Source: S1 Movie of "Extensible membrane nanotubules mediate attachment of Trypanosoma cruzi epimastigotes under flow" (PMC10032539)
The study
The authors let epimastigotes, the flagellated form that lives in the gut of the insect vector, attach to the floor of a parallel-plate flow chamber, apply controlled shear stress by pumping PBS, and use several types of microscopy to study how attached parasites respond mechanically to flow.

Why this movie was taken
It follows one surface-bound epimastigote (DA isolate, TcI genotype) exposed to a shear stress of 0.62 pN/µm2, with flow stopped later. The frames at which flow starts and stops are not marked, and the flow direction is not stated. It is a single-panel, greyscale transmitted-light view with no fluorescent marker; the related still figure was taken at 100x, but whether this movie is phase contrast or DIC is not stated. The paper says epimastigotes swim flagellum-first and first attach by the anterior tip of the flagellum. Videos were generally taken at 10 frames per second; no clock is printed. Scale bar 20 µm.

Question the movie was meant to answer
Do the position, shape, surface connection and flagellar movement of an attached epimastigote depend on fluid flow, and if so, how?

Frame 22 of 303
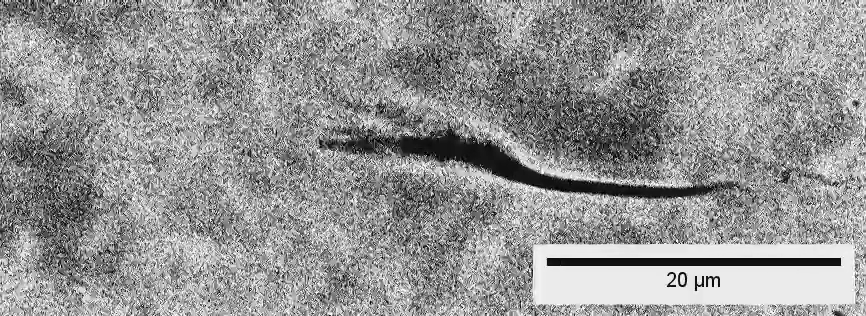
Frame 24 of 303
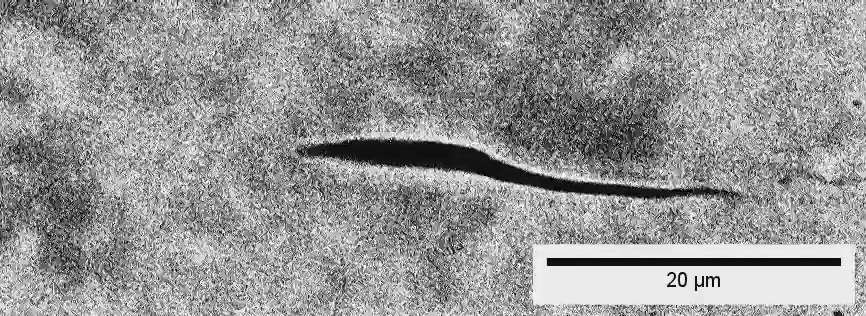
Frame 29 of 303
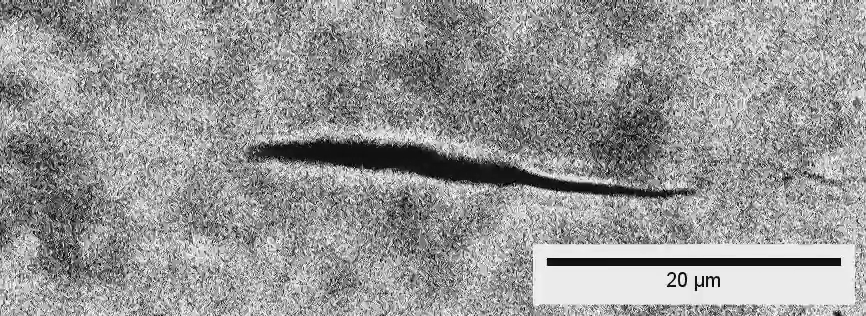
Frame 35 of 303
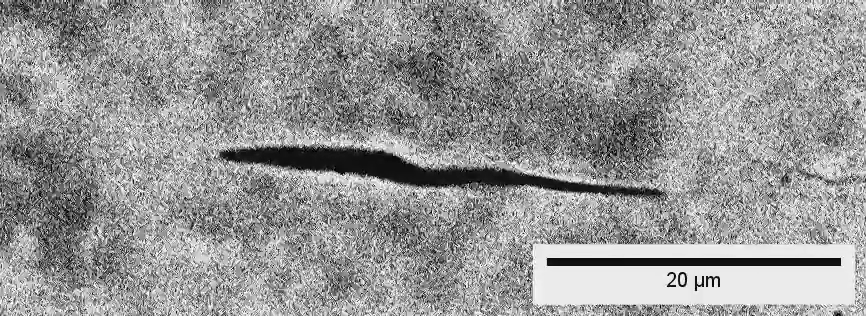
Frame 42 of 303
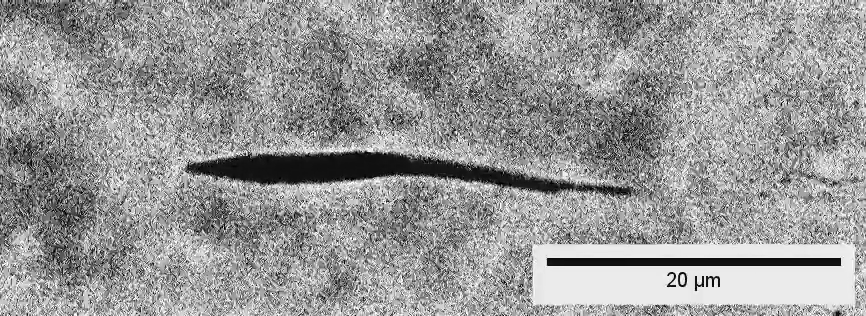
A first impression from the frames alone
The beat disappears as the cell aligns and retreats, then returns from the flagellar end toward the body. Seen: the small fan of flagellar blur at frames 1–21 thins to one sharp filament by about frames 22–25. No beat envelope is visible for roughly 180 frames of retreat. After the reversal, blur returns in the free flagellum at about frame 208, in the slim anterior body by 212–214, and in the thick body by about 242. Established: trypanosomatid flagella can start waves at the tip. Inference: tension or drag along the flagellum may mechanically suppress the beat and release it from the distal end first, or a mechanosensitive signal may stop and restart it. Flow timing is not marked, so dependence on flow is inferred.

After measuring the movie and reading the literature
Pulled parasite nearly stops beating, then resumes
In one parasite filmed through one flow cycle, the flagellum goes almost still while the cell is dragged backwards and starts beating again near its front end, then farther back, when the cell springs forward; the paper's two other filmed cells keep bending under stronger flow, so the cause is open.

The cause of this beat loss cannot be tested here: flow is not marked in the movie, tension was not measured, and there is one cell and one cycle. A sustained stop under flow is seen in 1 of the paper's 3 filmed cells.

In that cell the loss is real. Before the pull only the part beyond the dark front end is blurred. The posterior tip moves from frame 7-8, but the tip fan persists until the cell swings into line at 22-23, and the last tip hook straightens by 25-28. In frames 61-200 the anterior half's fast centreline motion is 0.04-0.10 µm, close to the stiff rear; the same measure gives about 1-2 µm once beating is back. Slow bending continues, and a very small beat is not excluded, so 'strongly reduced' is safer than 'stopped'.

Motion reverses at about frame 202. Blur appears at 205-208 just behind the flagellar tip and reaches the anterior body at 212-219. The first reader's order is broadly right, with limits. The extreme tip stays a still stub. The boundary moves 7 µm/s along the body but hardly moves in the laboratory frame at first, so the body slides into it. The body re-straightens before it suddenly rocks at 241-242. And the beat that returns is wider and in a different part of the cell.

Two partial tests of mechanical suppression gave no clear verdict. Envelope width and end-to-end span are inversely related (Spearman -0.61 over 25 windows; only -0.39, p = 0.10, in 222-300), but beating itself shortens the span, and blur starts when the span has hardly changed. In S2, at 1.55 pN/µm², bending increases with downstream speed (+0.60), against drag alone stopping the beat; Fig 6 and S4 Fig also show a bent flagellum under that stress. In S3 the cell bends and flips with flow labelled on.

Mechanical holding remains my leading account at about 45%, with spontaneous pauses (25%) and the authors' sensing idea (20%) close behind. Front-first recovery would be unsurprising given tip-to-base beating in trypanosomes.

The source paper already reports the stop and restart in its text, S1 caption and Fig 1. What it leaves out is the staged order of recovery, the still stub and the counter-examples. Searches found no report of that order. This is a modest single-cell addition to a known result.

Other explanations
Spontaneous or intermittent pauses coinciding with flow: 25%. For: S3 has held poses and bouts with flow labelled on, S2 quiet and active bouts at one nominal stress; one cycle only. Against: both transitions lie within about 2 s of the movement changes.
Flow or membrane-tension sensing that turns the motors down (authors' suggestion): 20%. For: near-stillness for 14 s or more; text says multiply tethered cells move less without flow. Against: fast return, and bending in S2 and S3 under higher stress. No signal was measured.
Extra surface contact holding the cell still: 7%. For: cell still at 2-22 µm in frames 1-7; distal stub stays still later. Against: the cell slides about 24 µm in the whole retreat, and goes on creeping while quiet.
Imaging artefact (focus, exposure, tiny or out-of-plane beat): 3% as a full account. Against: sharp outline, and the same measure detects later beating.

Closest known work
Nearest: PMC10032539 (opened), the source: same movie, already states the stop, the restart and a sensing idea. Left as new: only the staged order of recovery and the different beating region, in one cell.
PMC9536576 (opened, passages): trypanosome bends run tip to base, with pauses and reversals; no flow, pull or restart.
PMC10195081 (opened, passages): flagella of attached Leishmania haptomonad-like cells still move; no flow or tether.
PMC2894934 (opened, passages): structure of straight and bent T. cruzi epimastigote flagella; no live arrest.
PMC4180810 (abstract only): optically trapped T. brucei, propulsion force.
PMC11148470 (abstract opening only): intraflagellar transport under altered beating in Leishmania.
Eight searches found no report of pull- or flow-linked beat loss with front-first recovery in trypanosomatids.

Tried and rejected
First envelope measures were contaminated by background; replaced by column darkness and averaged profiles. A periodic residual beat in 61-180: only slow drift; faster beats alias at 10 fps. S3 tracking jumped between objects, so S3 was judged by eye. A single recovery wave was rejected (front slow and lab-fixed). The slack test failed technically once and was rerun: mixed, and cannot separate cause from effect. My earlier statement that the slack geometry supports the mechanical cause is therefore weakened, and its probability lowered from 55% to 45%. Exact flow on/off frames could not be recovered.

